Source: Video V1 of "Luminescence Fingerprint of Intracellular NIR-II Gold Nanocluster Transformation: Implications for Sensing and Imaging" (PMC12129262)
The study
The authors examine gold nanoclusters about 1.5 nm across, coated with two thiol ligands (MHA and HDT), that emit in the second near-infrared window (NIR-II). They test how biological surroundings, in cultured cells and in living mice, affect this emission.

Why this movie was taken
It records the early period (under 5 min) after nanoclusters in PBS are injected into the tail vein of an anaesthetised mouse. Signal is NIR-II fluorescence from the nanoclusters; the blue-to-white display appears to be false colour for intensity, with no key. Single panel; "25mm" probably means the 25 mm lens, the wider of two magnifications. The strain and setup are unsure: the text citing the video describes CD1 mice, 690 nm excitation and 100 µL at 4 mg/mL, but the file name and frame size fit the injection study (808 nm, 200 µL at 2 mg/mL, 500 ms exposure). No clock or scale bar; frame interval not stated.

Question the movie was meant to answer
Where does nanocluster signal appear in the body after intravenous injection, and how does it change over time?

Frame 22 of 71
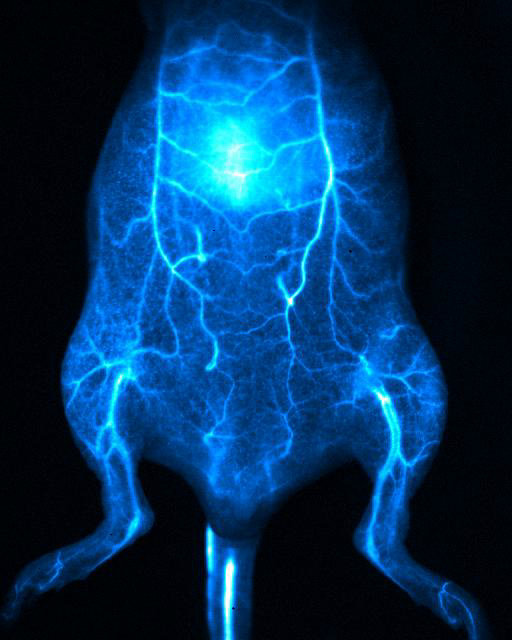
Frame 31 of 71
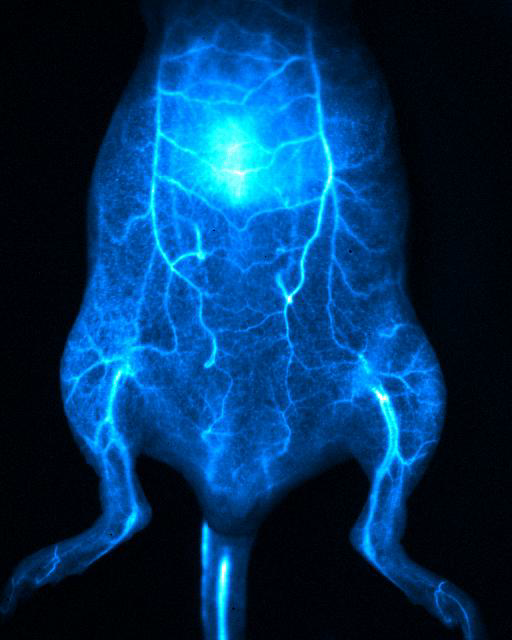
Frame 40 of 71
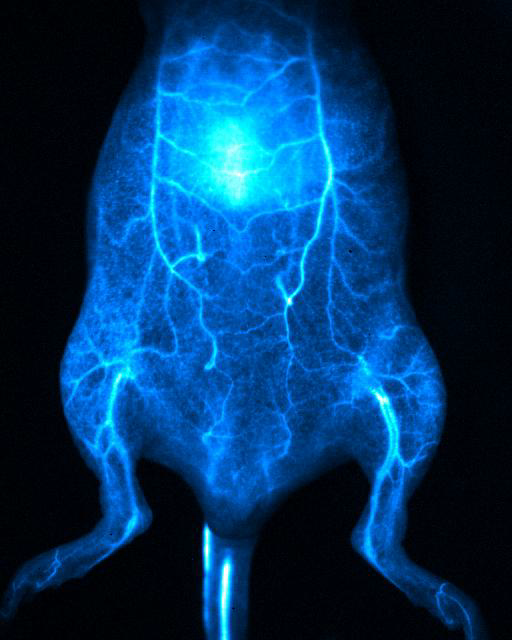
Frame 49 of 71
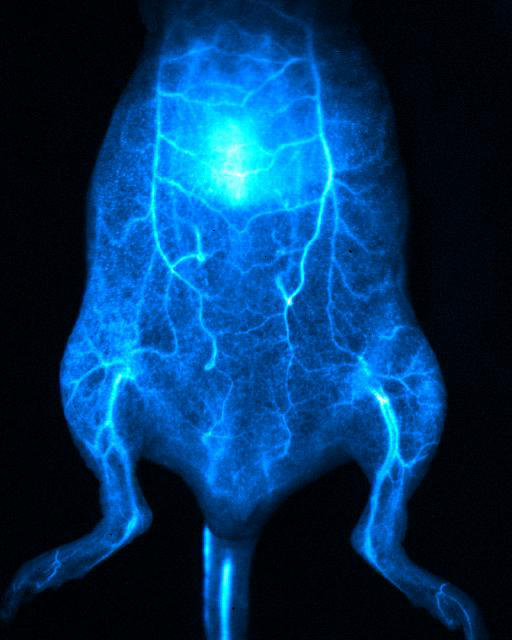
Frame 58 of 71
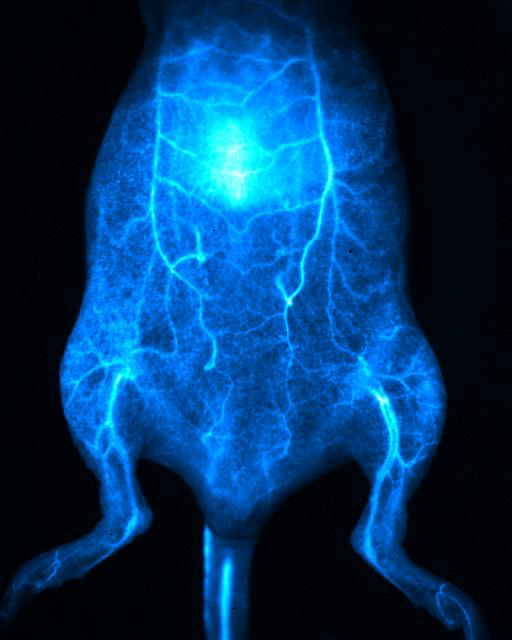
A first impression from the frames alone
Skin gains label while large veins lose it, after first-pass mixing is over. Seen: the vessel pattern is fixed from about frame 22, yet skin between vessels brightens (notes: about 30% on the flank, nearly 20% elsewhere) while belly trunks dim by about 6-11%. Flank skin ends above its first-pass level. Established: falling blood label alone cannot raise capillary-bed signal. Inference: slow leakage of about 1.5 nm clusters into interstitium fits best. A rise in skin blood volume is a serious alternative, from anaesthetic vasodilation or from warming by continuous near-infrared excitation, which the notes did not consider. Brighter emission after the clusters bind tissue or protein is another.

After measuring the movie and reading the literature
Skin brightens as vessels fade after injection
In one mouse injected with gold nanoclusters, skin between the vessels kept getting brighter while most arteries and veins faded, most likely because the tiny particles were leaking out of the blood, although widening of the smallest skin vessels was not ruled out.

The cause could not be tested: there is no blood-pool dye, tissue gold measurement, temperature record or clock. What follows separates what is seen from what is inferred, in one mouse.

Seen. After first-pass filling, skin between vessels brightens in 55 of 55 tiles of the lower trunk, groin and thighs, by a median 24%. The image-left flank gains 38% and passes its first-pass peak by 31%. Over the same frames vessels lose contrast against neighbouring skin: 11 of 11 early-filling arterial segments, 11 of 11 mixed segments and 27 of 33 venous segments. Six venous segments and a small set of fine vessels do not. The mouse moved between frames 20 and 34, by up to 1.85 px, but unshifted, settled frames give the same opposite trends, and background is flat. The first reader's observation is therefore right, and the 6-11% vessel loss is an underestimate, because brightening skin adds to vessel pixels.

Inferred. Similar fading of arteries and veins suggests less label in blood. A blood-only curve fails in seven of seven skin regions, and blood plus a slow tissue compartment fits them. More blood alone would need skin blood volume nearly to double in all seven. Leakage into interstitium is the best account, about 65% likely. Three results hold it back. A reversible compartment fits better than steady one-way uptake. The texture test is close to its control: texture lags mean brightness in 39 of 55 tiles, against 35 in a near-steady pair. And absolute texture rises in 44 of 55 tiles while blood label falls, which suggests some filling of small vessels, or finely patterned uptake. Dilation is therefore a serious rival at about 25%. Warming alone would dim these clusters.

The second movie repeats the skin rise but not cleanly the vessel fall: its abdominal trunk stays flat.

The source paper cites these movies for clusters in microvessels, and Fig 6B is a single still. Its supplement plots a 3.72 min plasma half-life and skin signal lasting hours, including in explanted skin, which agrees with leakage but starts later. The nearest paper opened, PMC10276870, reports a small dye peaking in untreated rat skin 5-10 minutes after injection while protein-bound ICG has already fallen. Early leakage of small agents into normal skin is thus known; what remains is a gold-cluster case in one mouse. The group's 2020 vascular-imaging paper could not be found and may already show it.

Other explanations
1. More blood in small skin vessels (isoflurane, laser warming): about 25% as main cause, quite possibly a contributor. For: absolute fine texture rises in 44 of 55 tiles; image-left flank keeps its relative texture (0.064 to 0.064); 196 px of small vessels keep contrast; 120 mW/cm2 at 808 nm in Methods. Against: needs near-doubling in seven regions while blood label falls. Untested: no temperature or blood-pool signal.
2. Slow filling of poorly perfused beds: about 5%. For: groin and lower belly decelerate and have the shortest fitted time constant, 64 frames. Against: flank and thigh fill by frames 8-9, dip, then pass that peak.
3. Brighter emission after binding: about 4%. BSA lengthens lifetime 54.7 to 62.1 ns; spectra in Fig 4F are normalised, so brightness is not given. Binding in blood should brighten vessels, which fade. Warming from 25 to 40 C dims emission by about 10% in water and 6% in cells (Fig 5B), so warming alone cannot brighten the label.
4. Display, drift or bleaching: about 1%. Flat background, opposite signs in the same frames, result kept in unshifted frames.

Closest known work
Nearest, opened: PMC10276870. In rat back skin a small hydrophilic dye, ASP5354, peaks 5-10 min after intravenous injection in untreated skin, while protein-bound ICG rises by 0.5 min and has fallen by 5 min; the author attributes the dye signal to leakage. Same: early skin rise from a small circulating agent. Differs: dye not gold, rat, no simultaneous artery and vein fading. Left as new here: only that the same trend is seen in one mouse with these gold clusters, with vessels fading in the same frames.
PMC9509333 (opened by passages): intravenous Au25 clusters, bladder signal at about 3 min; no skin time course in passages read.
PMC12129262 (source): late skin retention only.
PMC13067109 (opened by passages): nothing on skin leakage found.
The group's 2020 ACS Nano vascular-imaging paper (supplement reference 11) was not found in three searches and was not read; it may already show this.

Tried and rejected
Display change and drift: rejected. First artery class: withdrawn, since its pooled signal kept climbing to frame 18, a venous time course; purer class in a check. Vessel width: widths grew modestly, biased by saturation, not used. Texture: a check suggested diffuse label in 5 of 6 patches; a check, averaging frames that included movement, gave 29 of 55 tiles against; still frames gave 16 of 55 against, with a control of 20 of 55. Treated as inconclusive. One-way uptake model: beaten by a reversible compartment in 7 of 7 regions, which has one more free parameter.

